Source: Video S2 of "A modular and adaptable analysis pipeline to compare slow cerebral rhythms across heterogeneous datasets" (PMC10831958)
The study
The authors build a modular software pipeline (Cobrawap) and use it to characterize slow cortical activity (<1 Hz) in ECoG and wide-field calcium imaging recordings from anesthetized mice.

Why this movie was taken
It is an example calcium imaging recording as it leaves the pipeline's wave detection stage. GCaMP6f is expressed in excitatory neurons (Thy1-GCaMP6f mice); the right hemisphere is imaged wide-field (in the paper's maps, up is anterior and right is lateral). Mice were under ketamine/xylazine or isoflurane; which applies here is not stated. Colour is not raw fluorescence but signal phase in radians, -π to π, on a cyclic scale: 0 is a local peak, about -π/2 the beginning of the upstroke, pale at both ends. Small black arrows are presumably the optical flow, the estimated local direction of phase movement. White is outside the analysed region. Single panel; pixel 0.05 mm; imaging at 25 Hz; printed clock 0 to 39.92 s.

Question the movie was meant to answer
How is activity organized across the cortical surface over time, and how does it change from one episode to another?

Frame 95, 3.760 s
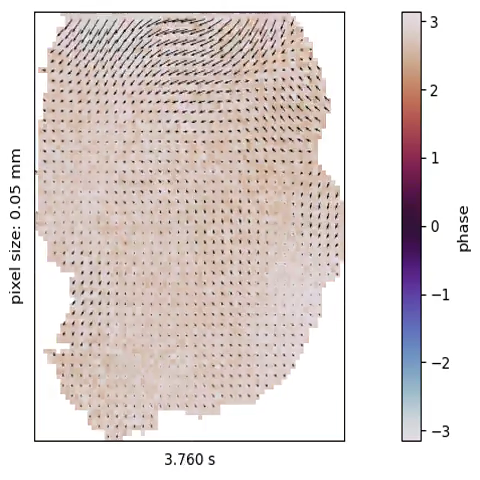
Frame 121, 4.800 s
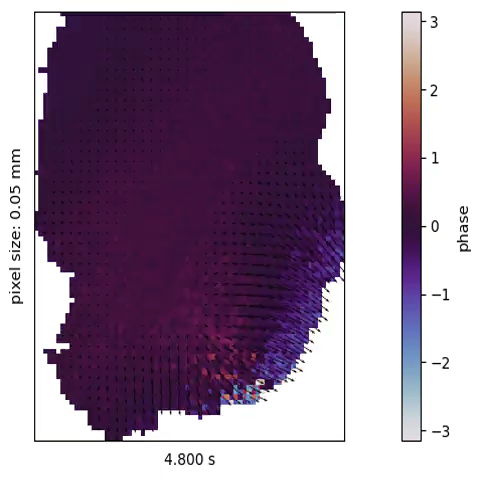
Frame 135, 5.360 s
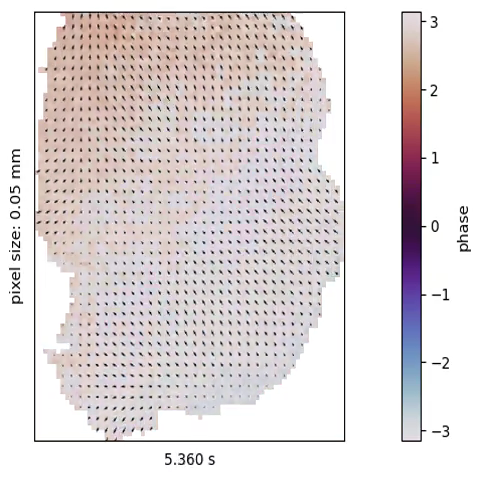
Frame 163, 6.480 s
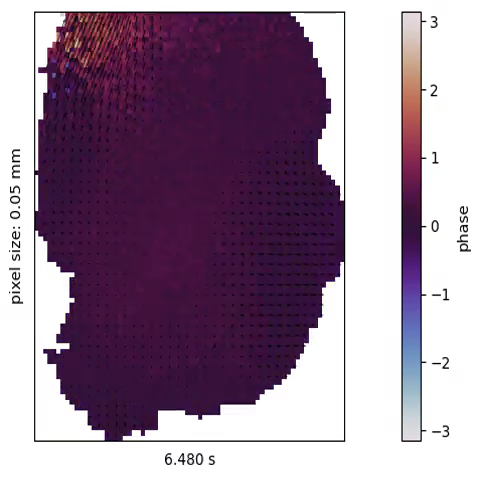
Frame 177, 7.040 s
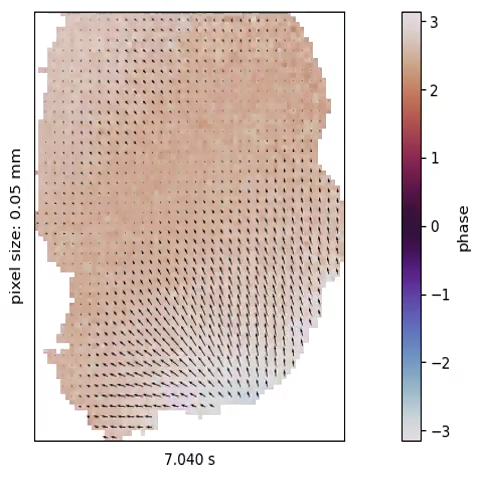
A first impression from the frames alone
A recurring diagonal boundary splits the hemisphere into two populations that do not complete the same number of cycles. Excitatory cells on the two sides are about a third to nearly half a cycle apart at 1.12 and 2.24 s, and the line returns in the same orientation at 15.04, 17.12 and 19.36 s although waves cross it in both directions. My notes count about 28 anteromedial against 21 posterolateral cycles. A fixed place for uncoupling suggests weaker connections, different excitability or a boundary between frontal-somatomotor and posterior sensory networks; this is inference. It recurs also later (35.36 s).

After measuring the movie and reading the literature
Back cortex skips cycles in close wave pairs
In this one anesthetized mouse the back-outer cortex logs about six fewer phase cycles than the front-inner cortex in 40 s, but no fixed line divides them: the losses come in six separate episodes with different edges, five of them during closely spaced wave pairs, probably because the first wave is too weak there to count as a full rotation.

The test that would settle the cause, wave amplitude at each place, cannot be run on a phase movie. What follows separates what is seen from what is inferred, in one recording.

The reader saw a diagonal line that returns and counted about 28 cycles in front-inner against 21 in back-outer cortex. The counts are right: 27.6 and 21.1. The fixed boundary is not. Cycle number falls in steps between about 2 and 4 mm along the axis, each from one brief episode. The six edges lay from 2.2 to 3.8 mm and enclosed 10-62% of the field. After 23 s no lasting posterolateral loss occurred, so 35.36 s is no such uncoupling. What does recur is orientation: five of six edges lie at 34-46 degrees, the same diagonal as the wavefronts. The paper reports that axis and plots such contours, and labels the band at 2.320 s a wavefront.

Five of six episodes are pairs of waves less than 1 s apart. Six such intervals exist; five lose a posterolateral cycle, one does not, and none of 20 longer intervals does. In these pairs posterolateral phase starts up, turns back, then joins the second wave. It turned back between -1.86 and -0.83 rad. In simulation a faded first wave turns back near -1.6, slow calcium decay near -0.9 to -1.2, and an early second wave near -0.5. Three of five pairs sit within the fading range, a fourth nearly, and one fits slow decay better. Fading without any boundary also reproduces the deficit and moving edges.

Several results count against this. Similar turn-backs occur in 5 of 21 other cycles without a lost rotation. In Fig 6A, a trace from this recording, one first peak is higher than its partner, and a low peak at 19.7 s was not lost posteriorly. Five singularity frames fall at times with no lasting loss, and none was caught at 13.1 s. The first episode, near 2.1 s, is not a pair at all. I put weak first waves at about 0.6; why they would be weak (excitability, connections, or optics) is untested.

The paper warns that Hilbert phase counts peaks only after full rotations, and Fig S7 draws partial clusters beside full wavefronts. The nearest paper, PMC7189682, excludes partial and overlapping waves by rule. This is a new instance of a known kind: only the place and pairing of lost cycles appear unreported.

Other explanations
1. Fixed connectivity or areal boundary between two oscillators: 0.05-0.1. For: shared orientation and preferred zone. Against: edges from 2.2 to 3.8 mm, stepped counts, no lasting PL loss in the last 17 s. No atlas registration was possible.
2. Gradient of excitability or connection strength making weak waves die out: would be a cause of the best explanation; untested.
3. Optical or processing effect as the main cause (dim curved margin, background subtraction, slow decay merging peaks): 0.3. For: raw image dims posterolaterally, paper warns that Hilbert phase disregards overlapping peaks, the 22 s pair resembles slow decay. Against: no deficit after 23 s with the same optics (though close pairs are also absent then), and most turn-back phases.
4. Second wave starts early in PL cortex and overrides the first: 0.1 alone; turn-back phase fits poorly.
5. Vessel or bone edge: under 0.05; the conspicuous vessel runs transversely, by eye in a low-resolution image.
6. Decoding or unwrapping error: under 0.05 for the total; Fig 6A ticks match decoded triggers. Thin +/-1 strips near 2 and 7.6 s may be errors.

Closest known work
NEAREST: PMC7189682 (opened): Thy1-GCaMP6f, ketamine/xylazine, two mice, eight 40 s sets, probably the same data. Keeps only waves recruiting at least 75% of pixels and says this rules out overlapping patterns and partial waves. Same: partial and overlapping waves exist. Left as new: where they lose cycles, and that 5 of 6 close pairs here do so posterolaterally.
PMC10011502 (opened): twelve 40 s GCaMP6f acquisitions from two mice; same 75% rule, two main directions. Differs: no regional cycle deficit in passages read.
PMC5401891 (opened): mouse voltage imaging, barbiturate; slow waves recruit variable areas, local-global continuum; analyses only events over 50% of area.
PMC7835516 (abstract only): rat isoflurane burst suppression with focal onset and local asynchrony.
Eight searches found no paper counting regional phase slips in anesthetized mouse slow waves; the search covers titles and abstracts only.

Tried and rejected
First decode used the wrong colormap, reversing phase sign; redone from the movie's colorbar. One row at 3.5 mm carries a spurious +1 from 1.76 s, so whole-field windows were used. Phase noise as an amplitude proxy was inconsistent across episodes. Steepest-point tracking in a strip jumps and cannot give speeds. An earlier draft said the slips were the five shortest intervals; they are five of the six shortest. In the boundary-free simulation one of three runs without gradient still showed one transient edge, though counts stayed equal; weak gradients (0.3) lost 0-1 cycle.

